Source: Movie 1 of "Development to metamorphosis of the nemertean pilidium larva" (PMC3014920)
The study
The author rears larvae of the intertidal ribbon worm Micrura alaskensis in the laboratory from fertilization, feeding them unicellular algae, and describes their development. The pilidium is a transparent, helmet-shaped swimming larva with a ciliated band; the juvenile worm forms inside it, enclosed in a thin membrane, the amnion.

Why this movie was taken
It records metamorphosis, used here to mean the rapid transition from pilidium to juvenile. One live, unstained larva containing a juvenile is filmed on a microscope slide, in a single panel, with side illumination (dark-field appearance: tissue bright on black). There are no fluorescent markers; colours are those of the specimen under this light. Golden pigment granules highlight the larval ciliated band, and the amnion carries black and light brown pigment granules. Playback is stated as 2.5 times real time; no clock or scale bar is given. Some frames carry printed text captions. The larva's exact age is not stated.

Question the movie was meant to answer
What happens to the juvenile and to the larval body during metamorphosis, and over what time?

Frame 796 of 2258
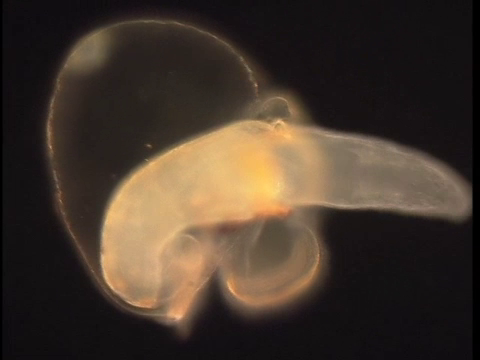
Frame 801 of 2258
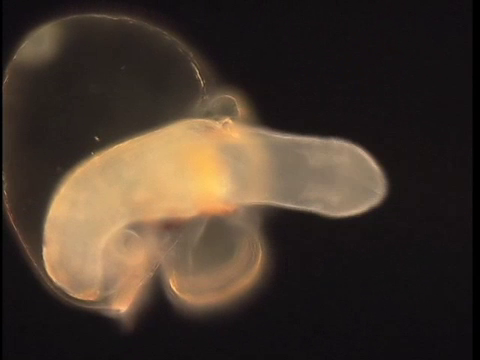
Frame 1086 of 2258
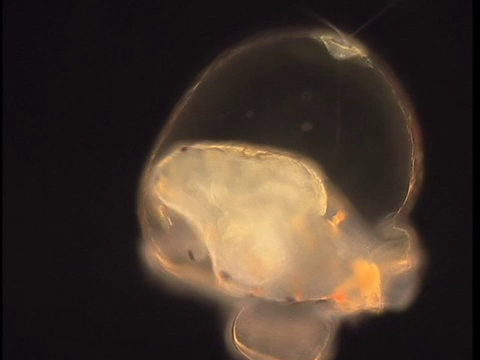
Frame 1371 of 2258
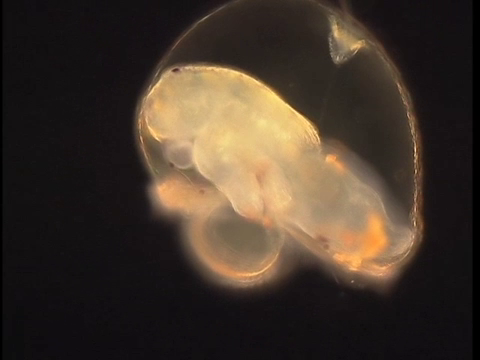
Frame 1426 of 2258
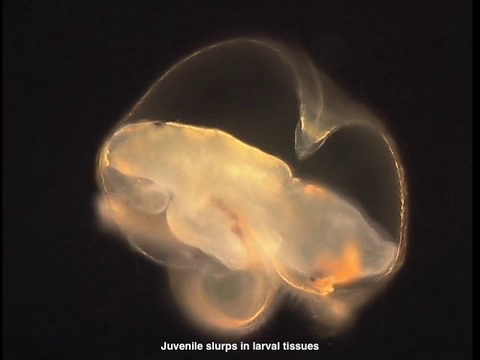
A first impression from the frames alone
The apical organ is pulled in repeatedly, then changes from rebounding to staying down. Seen: the organ is drawn in just before rupture, again by 903, deep at 1160, 1289 and 1354, partly released at 1371, and deep at 1418-1482, with the dome smooth in between. A faint strand runs inward at 1086-1096. Early pulls rebound; once material is in the mouth the funnel persists. Established: an apical muscle runs to the larval esophagus in this species. Inference: larval muscle contracts first, then swallowing of the esophagus holds the same line taut. Larval muscle would then be helping deliver the larva to the worm's mouth.

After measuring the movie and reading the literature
Larval roof twitches inward before being eaten
In one filmed ribbon worm larva, the sensory organ on its roof was pulled inward seven times as the young worm broke out and ate it, once while the larva was still unbroken; a larval muscle is the likely but untested cause.

The cause of this motion was not tested: nothing was cut, no muscle signal was imaged, there is one live larva, and intake could be timed only by eye.

A pilidium is a transparent helmet with a tufted sensory organ at its crown. As the juvenile worm breaks out and eats this larva, the crown is pulled inward in seven episodes. Three were measured by hand: the distance from organ tip to the notch between the worm's trunk and head falls from about 155 px to 48, recovers to 126, falls to 25, recovers to 84, then stays near 20 until about frame 1500. Four earlier ones were seen by eye. Full return was seen in three of seven. A straight strand runs from the organ toward the notch, brighter than sham lines in 8 of 9 frames, all from 1081 onward.

Two parts of the first account fail. The pulls do not begin near rupture: at 245-249 the organ jumps inward about 45-50 px and is back by 253, with the larval skin unbroken and the worm's head still in the amnion. And there is no clean change to staying down when food enters the mouth. Long holds begin at about 1113 and 1257; ingested material is plain only from about 1337-1353, and a partial release follows it. Yet the trend is partly right: rebounds become less complete and holds longer. Even the last hold ends, and by 1529-1637 the organ lies near the dome surface over the worm's head.

The likeliest puller is a larval muscle (about 70%). In a different, 17-day larva an actin bundle runs from apical plate to the top of the esophagus and onward, and Figure 5A shows one other intact larva with a deep dimple. Six of seven episodes started before visible intake, and one before rupture. That the filmed strand is this bundle, and contracts, is inference. The notch was nearly still in only one measured pull (1249-1273); in two others the whole larva shifted. Swallowing may tighten the same line after 1377, since its lower end is hidden.

That the muscle delivers the larva to the mouth is weak, because the organ rises again before being eaten. The nearest paper opened, the source itself, shows dimple and strand without comment in the passages and figures read; PMC3751302 describes larval muscle in feeding, not metamorphosis. What is left as new is the timing and reversibility of the pulls in one larva under a coverslip. Cantell 1966 and Lacalli 2005 could not be read and may describe it.

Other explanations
1. The juvenile swallowing the esophagus pulls the same line. For: the longest hold (1377-1500) coincides with visible intake and rebounds get weaker toward it (126, then 84, then none). Against: 6 of 7 episodes began before ingested material was plain, and 1 of 7 before the skin broke. About 15% for most pulls; about 40% as a contributor after 1377.
2. Juvenile wriggling drags the dome. For: head retraction at 861 and whole-larva shift at 1113. Against: notch nearly still in 1249-1273, the one pull where this was clean. About 10%.
3. Passive collapse after rupture. Against: a pull before rupture and full returns in 3 of 7. About 3% as cause; it may deepen later pulls.
4. Focus, rotation or splice artefact. Depth is a 2D projection and focus shifts occur, especially at 1253-1269, but a cone with the tuft inside is sharp in many sampled frames. About 2%.
Trigger, not force: coverslip or light irritation is not excluded; the paper says larvae were trapped under coverglass, and compressed pilidia feed poorly (PMC3751302).

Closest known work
NEAREST OPENED: PMC3014920, the source: same movie; figures show the dimple and a strand without comment. Left as new: the count, timing and reversibility of the pulls in one larva, including one before rupture.
PMC3751302, How the pilidium larva feeds (opened, muscle passages and Fig 3 section): same species; network of smooth and striated larval muscle, fast flexions of lobes and lappets. Same: larval contractility. Differs: 2-4-week larvae, no metamorphosis, no apical retraction in passages read.
PMC5299685, pilidium nielseni (opened, metamorphosis section): juvenile backs out and draws the larval body into its mouth; no apical pull in passages read.
PMC6617912 (opened by keyword): contractions of pilidial lobes on a holding pipette; not the apical organ.
PMC3670813 and PMC4017827 (opened by keyword): apical plate neurons and cell turnover; nothing on pulling.
PMC3658900 (not opened; search hit only): phoronid larval muscles through metamorphosis, where part of the larval body is eaten.
Not accessible: Cantell 1966 and Lacalli 2005 (seen in reference lists); either may already describe apical retraction.

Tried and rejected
Automatic thresholding of the organ picked the juvenile's edge and was dropped. Redness inside the juvenile (R/G, 99th percentile) followed focus: 1.41 at 1113, 1.30-1.35 at 1233-1353, 1.40-1.43 at 1385-1497; the late rise agrees with intake but is no higher than at 1113, so intake was timed by eye only. A clean switch tied to intake was rejected because two long holds began before the streak was plain. Strand test failed at 1365. Times in seconds were not attempted.

